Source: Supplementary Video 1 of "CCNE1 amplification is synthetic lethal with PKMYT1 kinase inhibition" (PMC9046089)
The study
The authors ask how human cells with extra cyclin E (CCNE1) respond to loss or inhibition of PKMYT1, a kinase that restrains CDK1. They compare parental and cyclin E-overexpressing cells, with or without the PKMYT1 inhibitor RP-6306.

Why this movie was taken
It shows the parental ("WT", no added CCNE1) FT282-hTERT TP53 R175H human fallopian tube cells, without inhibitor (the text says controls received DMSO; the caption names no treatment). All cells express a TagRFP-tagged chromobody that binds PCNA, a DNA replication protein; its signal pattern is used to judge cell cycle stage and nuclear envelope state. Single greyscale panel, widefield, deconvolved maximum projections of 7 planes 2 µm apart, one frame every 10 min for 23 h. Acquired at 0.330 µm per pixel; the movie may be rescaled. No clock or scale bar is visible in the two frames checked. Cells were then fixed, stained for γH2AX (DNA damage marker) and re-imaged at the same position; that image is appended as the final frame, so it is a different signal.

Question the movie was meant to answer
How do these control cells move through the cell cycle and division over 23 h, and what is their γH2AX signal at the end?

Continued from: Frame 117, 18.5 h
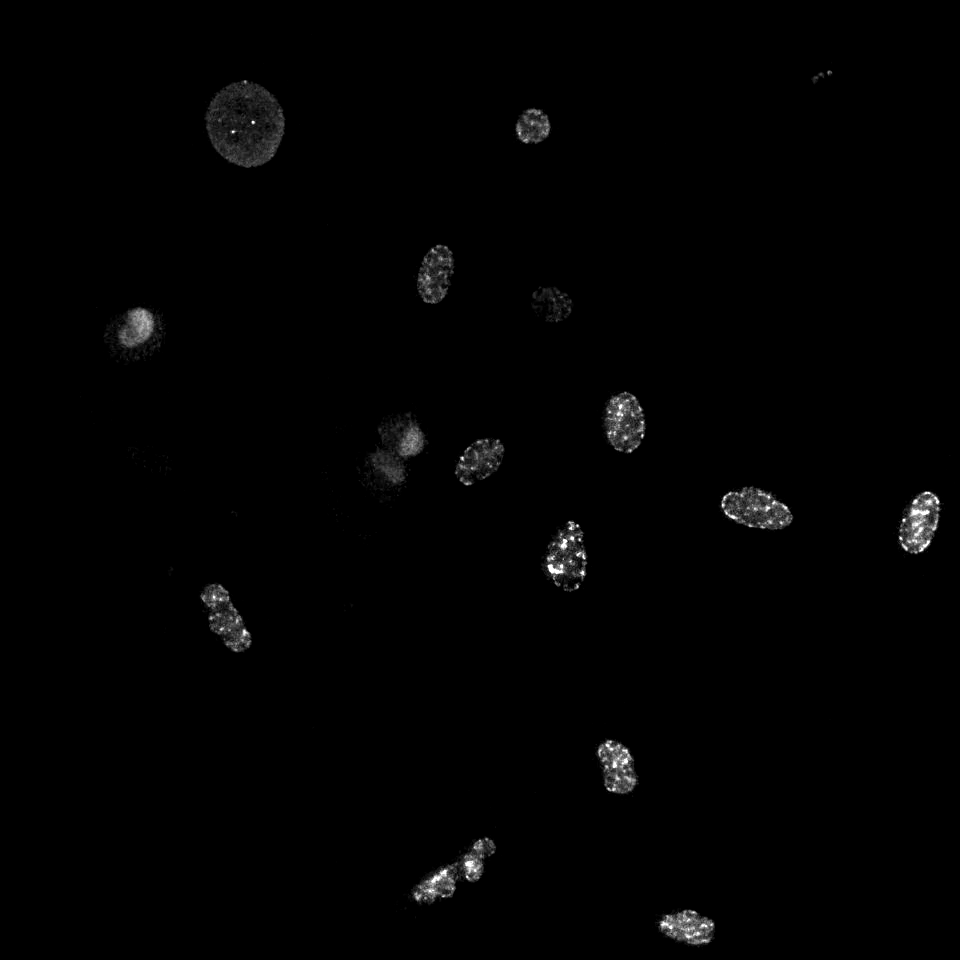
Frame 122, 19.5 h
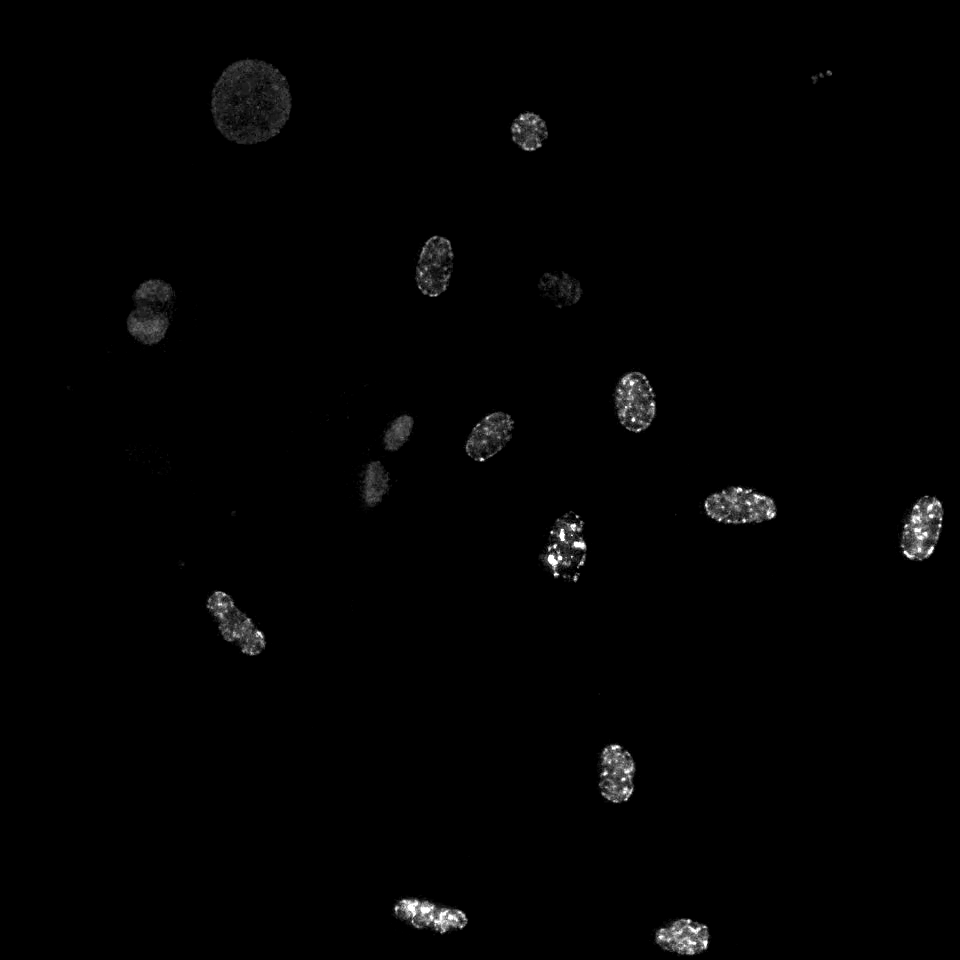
The second small sister enters and completes anaphase, having spent about 2.3 h in G2, so here too CDK1 is released only after replication ends. Its compact nucleus gives way to an even, cell-wide PCNA disc by 18.7 h, and two similar bodies are distinct by 19.1 h, still touching at 19.5 h. Rounding preceded envelope breakdown by much less time than in its sister, so it is a poor clock for mitosis. The first sister's daughters lose their hazes and become small, even nuclei, consistent with resealed envelopes, nuclear import and G1.

The large edge nucleus reaches the end of S phase after about 16 h: its last two foci persist to 19.1 h, fade at 19.3 h and are not visible at 19.5 h. It appears to enter G2 with an intact envelope.

The central elongated nucleus concentrates PCNA into a few very bright clusters in dark nucleoplasm, deep in late S. The lobed chain's two clumps rejoin by 18.7 h and keep their foci, so its parts are better connected than I suggested.

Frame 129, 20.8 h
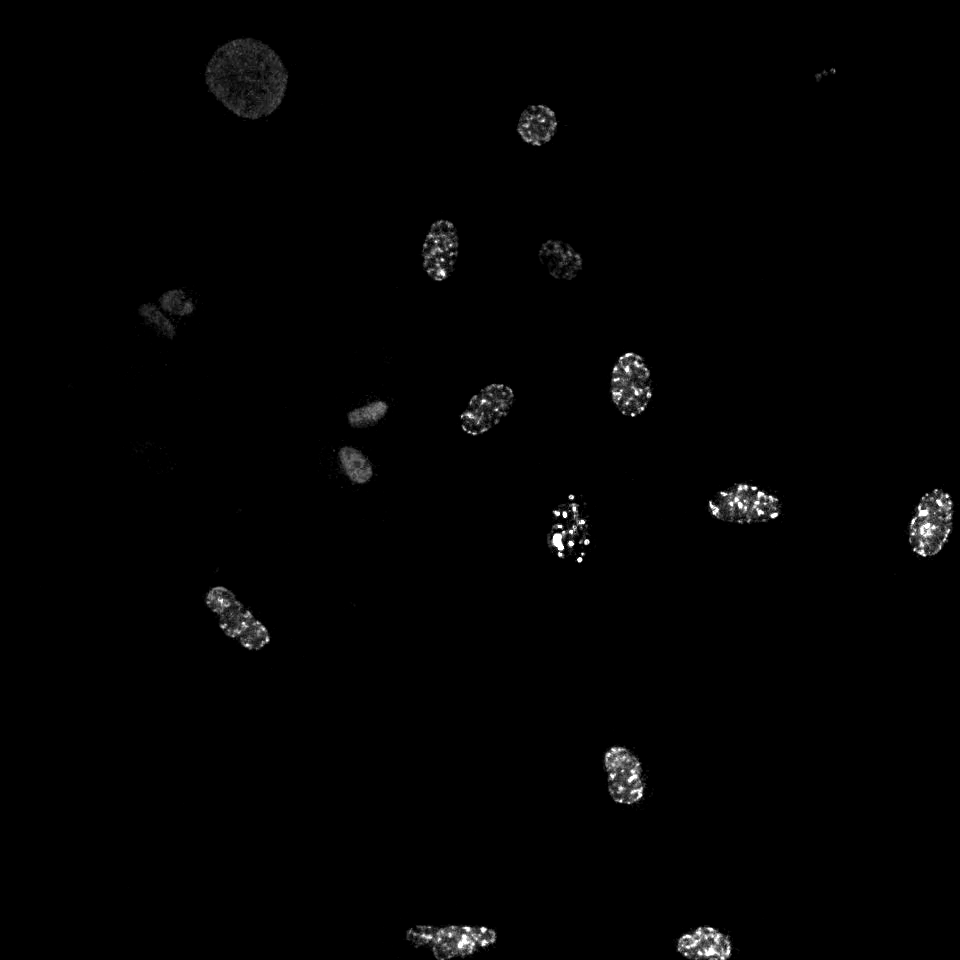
The replicating nuclei now move together toward late S. The central elongated nucleus, over 12 h into S, is furthest along: its irregular clusters resolve into rounder, separate foci around one persistent large cluster, as expected when the remaining forks are confined to heterochromatin. Its nucleoplasm stays dark rather than filling with even PCNA, so final clamp release has not begun. The replicating nuclei above and to its right gather PCNA into coarser internal and rim foci, fitting mid-to-late S, and the upper elongated nucleus shifts the same way, mostly after 20.1 h.

The second sister's daughters separate by about 20.4 h into two dim nuclei without foci. The first sister's daughters stay even, and one shows a dark area, probably a nucleolus; both pairs fit early G1.

The large edge nucleus shows one or two weak foci again at 19.7 to 19.9 h, so a last slow domain or retained clamps had probably drifted out of focus, then is even and intact to 20.8 h. It is in G2, with CDK1 presumably restrained. The lobed chain becomes more irregular but keeps its foci. No new cell enters mitosis.

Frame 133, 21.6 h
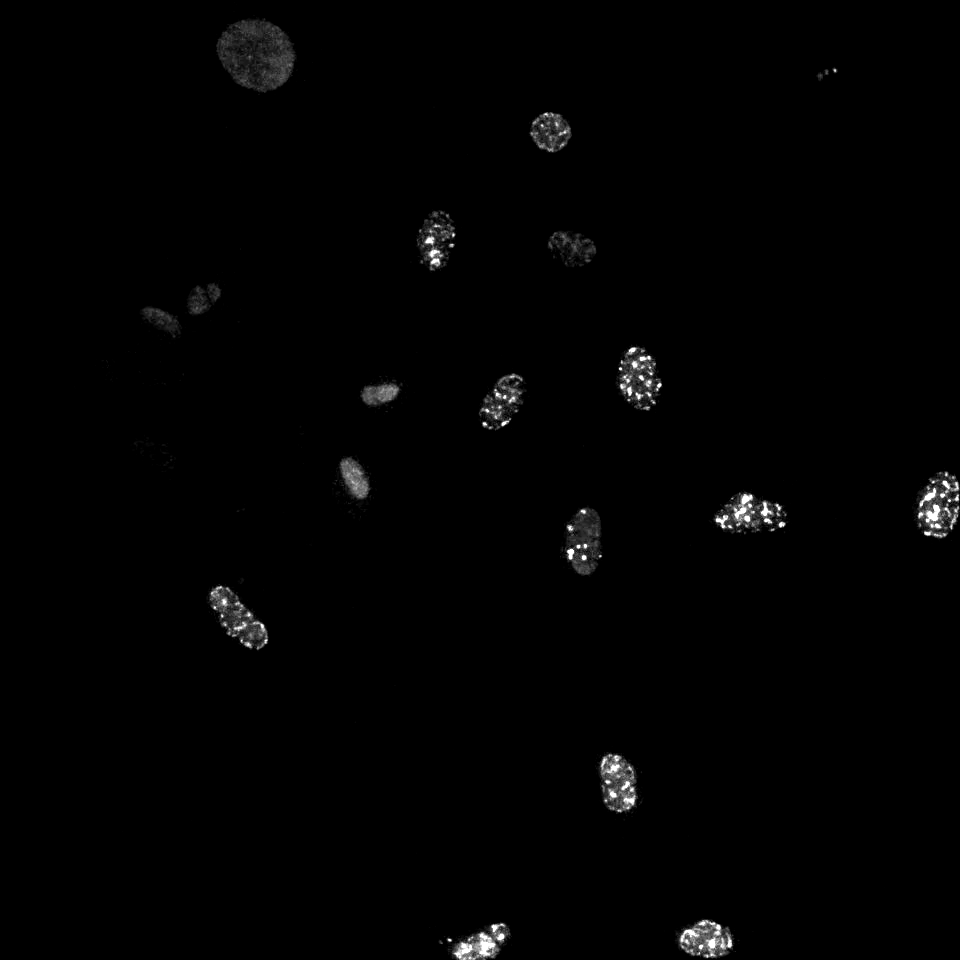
The central elongated nucleus reaches the last stretch of S phase. Its large cluster, still present at 21.2 h, breaks up into separate foci, and about six or seven remain by 21.6 h. At the same time its dark nucleoplasm fills with even PCNA, mostly between 21.2 and 21.6 h. The final heterochromatic forks are probably finishing, returning clamps to the soluble pool. It is not yet in G2.

Its two neighbours to the right follow the same path. Both gather PCNA into brighter, more discrete foci, most clearly in the rightmost nucleus from 21.2 h, as expected on moving into late S. The upper elongated nucleus builds large internal clusters too.

The large edge nucleus is still even and intact about 2 h after S, so it remains in G2 with CDK1 presumably restrained. Both daughter pairs stay free of foci, consistent with G1. The lobed chain, partly leaving the field, keeps bright foci, though small spots lie apart from it and might be a separated fragment. No cell divides.

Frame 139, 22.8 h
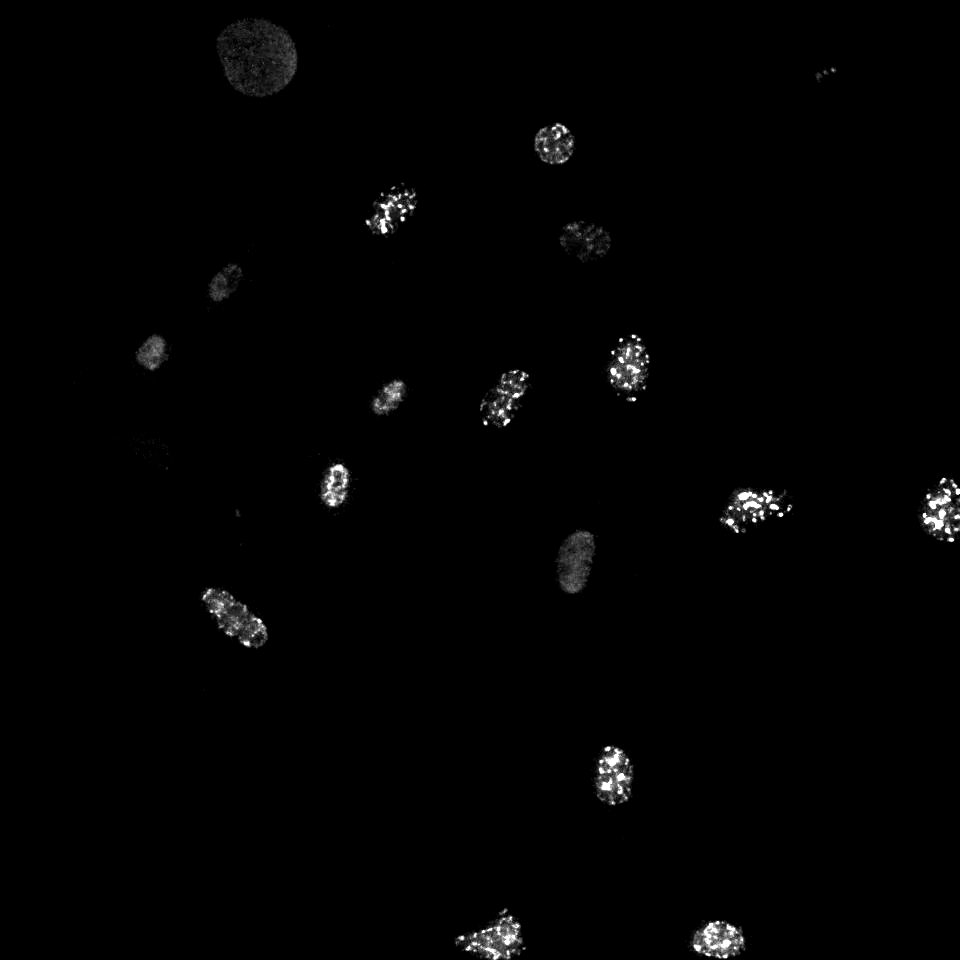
One daughter born in this movie starts replicating just under 4 h after its mother divided. It is in the brighter of the two daughter pairs: its PCNA is nearly even at 21.6 h, turns granular by 22.0 h and forms bright rim and internal foci from 22.2 h as clamps load onto new forks. This is at the short end of the 4 to 10 h G1 seen in earlier daughters here. CDK2 staying active through mitosis and mutant p53 offering little restraint could explain it; with normal p53, damage from the mother's S phase raises p21 and can hold daughters in G1 (PMC5364389). Its sister stays even until 22.6 h and is patchy at 22.8 h, perhaps just entering S. The dimmer pair shows no clear foci.

The central elongated nucleus finishes S after about 13 h: about seven foci fall to three at 21.8 h, two at 22.0 h and none by 22.2 h, leaving even PCNA in an intact G2 nucleus. Its right-hand neighbours hold discrete late-S clusters.

The large edge nucleus remains in G2 nearly 3 h after S, about as long as the slowest of the cells that went on to divide. The lobed chain's outlying spots now adjoin it, weakening my separated-fragment suggestion. No cell divides.

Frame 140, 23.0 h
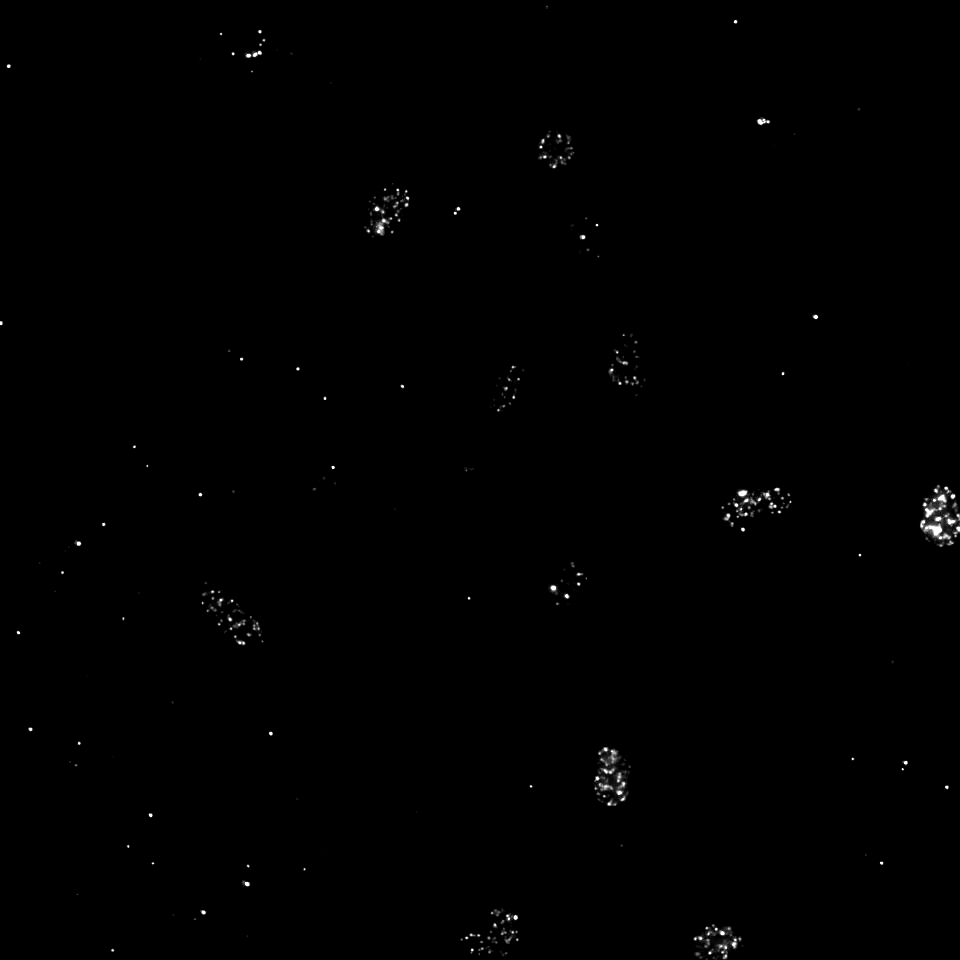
These control cells carry γH2AX mainly while they copy DNA. This last frame shows the fixed, stained cells, so the altered pattern is a new readout, not a 10-minute response. Nearly all the nuclei that were in established S phase at 22.8 h contain discrete γH2AX foci, densest in the rightmost nucleus and still clear in the lobed ones. The load varies more than tenfold, however: the late-S nucleus above the central one is much weaker than its equally late neighbours, and one faint S-phase nucleus has only about five foci. Replication stage alone therefore does not set the signal. ATR probably phosphorylates H2AX at slowed or stalled forks; in other cells it fires transiently during unperturbed S phase (PMC6436092).

The G1-like nuclei are almost negative, and the daughter that had just entered S has only faint spots despite bright PCNA, which argues against simple chromobody bleed-through. The large edge nucleus and the central elongated nucleus, both in G2, keep roughly ten foci or fewer, perhaps unrepaired lesions or residual fork damage. Dots outside nuclei are probably antibody background.

No nucleus is evenly filled with γH2AX, so this baseline fits local, replication-linked damage rather than nucleus-wide breakage, after divisions that followed completed S phase wherever both could be followed.

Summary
These fallopian tube cells copy their DNA, pause in G2, then divide, the order CDK1 restraint by PKMYT1 and WEE1 is known to protect. PCNA foci mark clamps at replication sites; as S proceeds they become fewer and larger as copying moves into late domains, then disappear. Frames are 10 min apart, so durations below count frames and are about 15% shorter than label differences. Six cells divide between just before 0.0 h and 7.7 h, one followed by a ring of blebs. Twelve nuclei starting S between 6.5 and 14.5 h trace back to these divisions, some only probably, with a G1 of about 4 to 10 h. Two presumed sisters start S by 3.5 to 3.9 h and finish after 9.5 and 10.5 h. Their envelopes break down by 17.1 and 18.7 h, and one daughter starts replicating at about 22 h. A very large nucleus enters S at about 0.2 h, replicates for about 16 h and stays in G2. At 23.0 h, γH2AX foci are most numerous in nuclei that were replicating.

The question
Partly answered. In the six cells followed from the end of S into mitosis, even nuclear PCNA persisted for about 1.8 to 3 h before envelope breakdown, close to the 2.1 h reported in HeLa (PMC3447815). None entered mitosis with visible replication foci. The 23.0 h frame shows discrete γH2AX foci in S-phase nuclei, varying more than tenfold, about ten or fewer in two G2 nuclei, almost none in G1-like nuclei, and no even nucleus-wide staining. Few cells were seen, one field was imaged, and several early divisions looked abnormal. CDK1 activity was not measured, and without the cyclin E or RP-6306 conditions this is only a baseline.

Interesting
1. The very large nucleus replicated for about 16 h, against 9.5, 10.5 and 13 h in three other nuclei, and covered about two to three times their area. Its G2, nearly 3 h so far, is not yet longer than that of dividing cells, so only its S is clearly slow. It may be polyploid; tetraploid cells can lack enough replication factors in their first S phase (PMC8986533). Confidence is moderate for slow S and low for ploidy. DNA-content imaging, centrosome counts and EdU pulses would test this.

2. Lobed or fragmented nuclei entered S, and one completed it in about 13 h. Two of them formed from pieces left around the blebbed cell, so that cell probably survived an abnormal division, and the lobes of one string gained foci together at 12.2 to 12.4 h. Shared cytoplasmic CDK2 activity could synchronise them. Confidence is good for the timing, moderate for the origin and low for the cause. H2B and lamin markers with a CDK2 sensor would show whether the lobes share a cell and a signal.

3. Sisters differed in how long they waited in G1. Some pairs started S within 10 to 40 min of each other, others about 1.5 to 2 h apart, and pairs ranged from about 4 to 10 h. Inherited CDK2 activity, p21 or damage might set G1 length. Confidence is moderate, because faint daughters were hard to follow. Lineage tracking with CDK2 and p21 reporters, with and without p53 restoration, would test it.

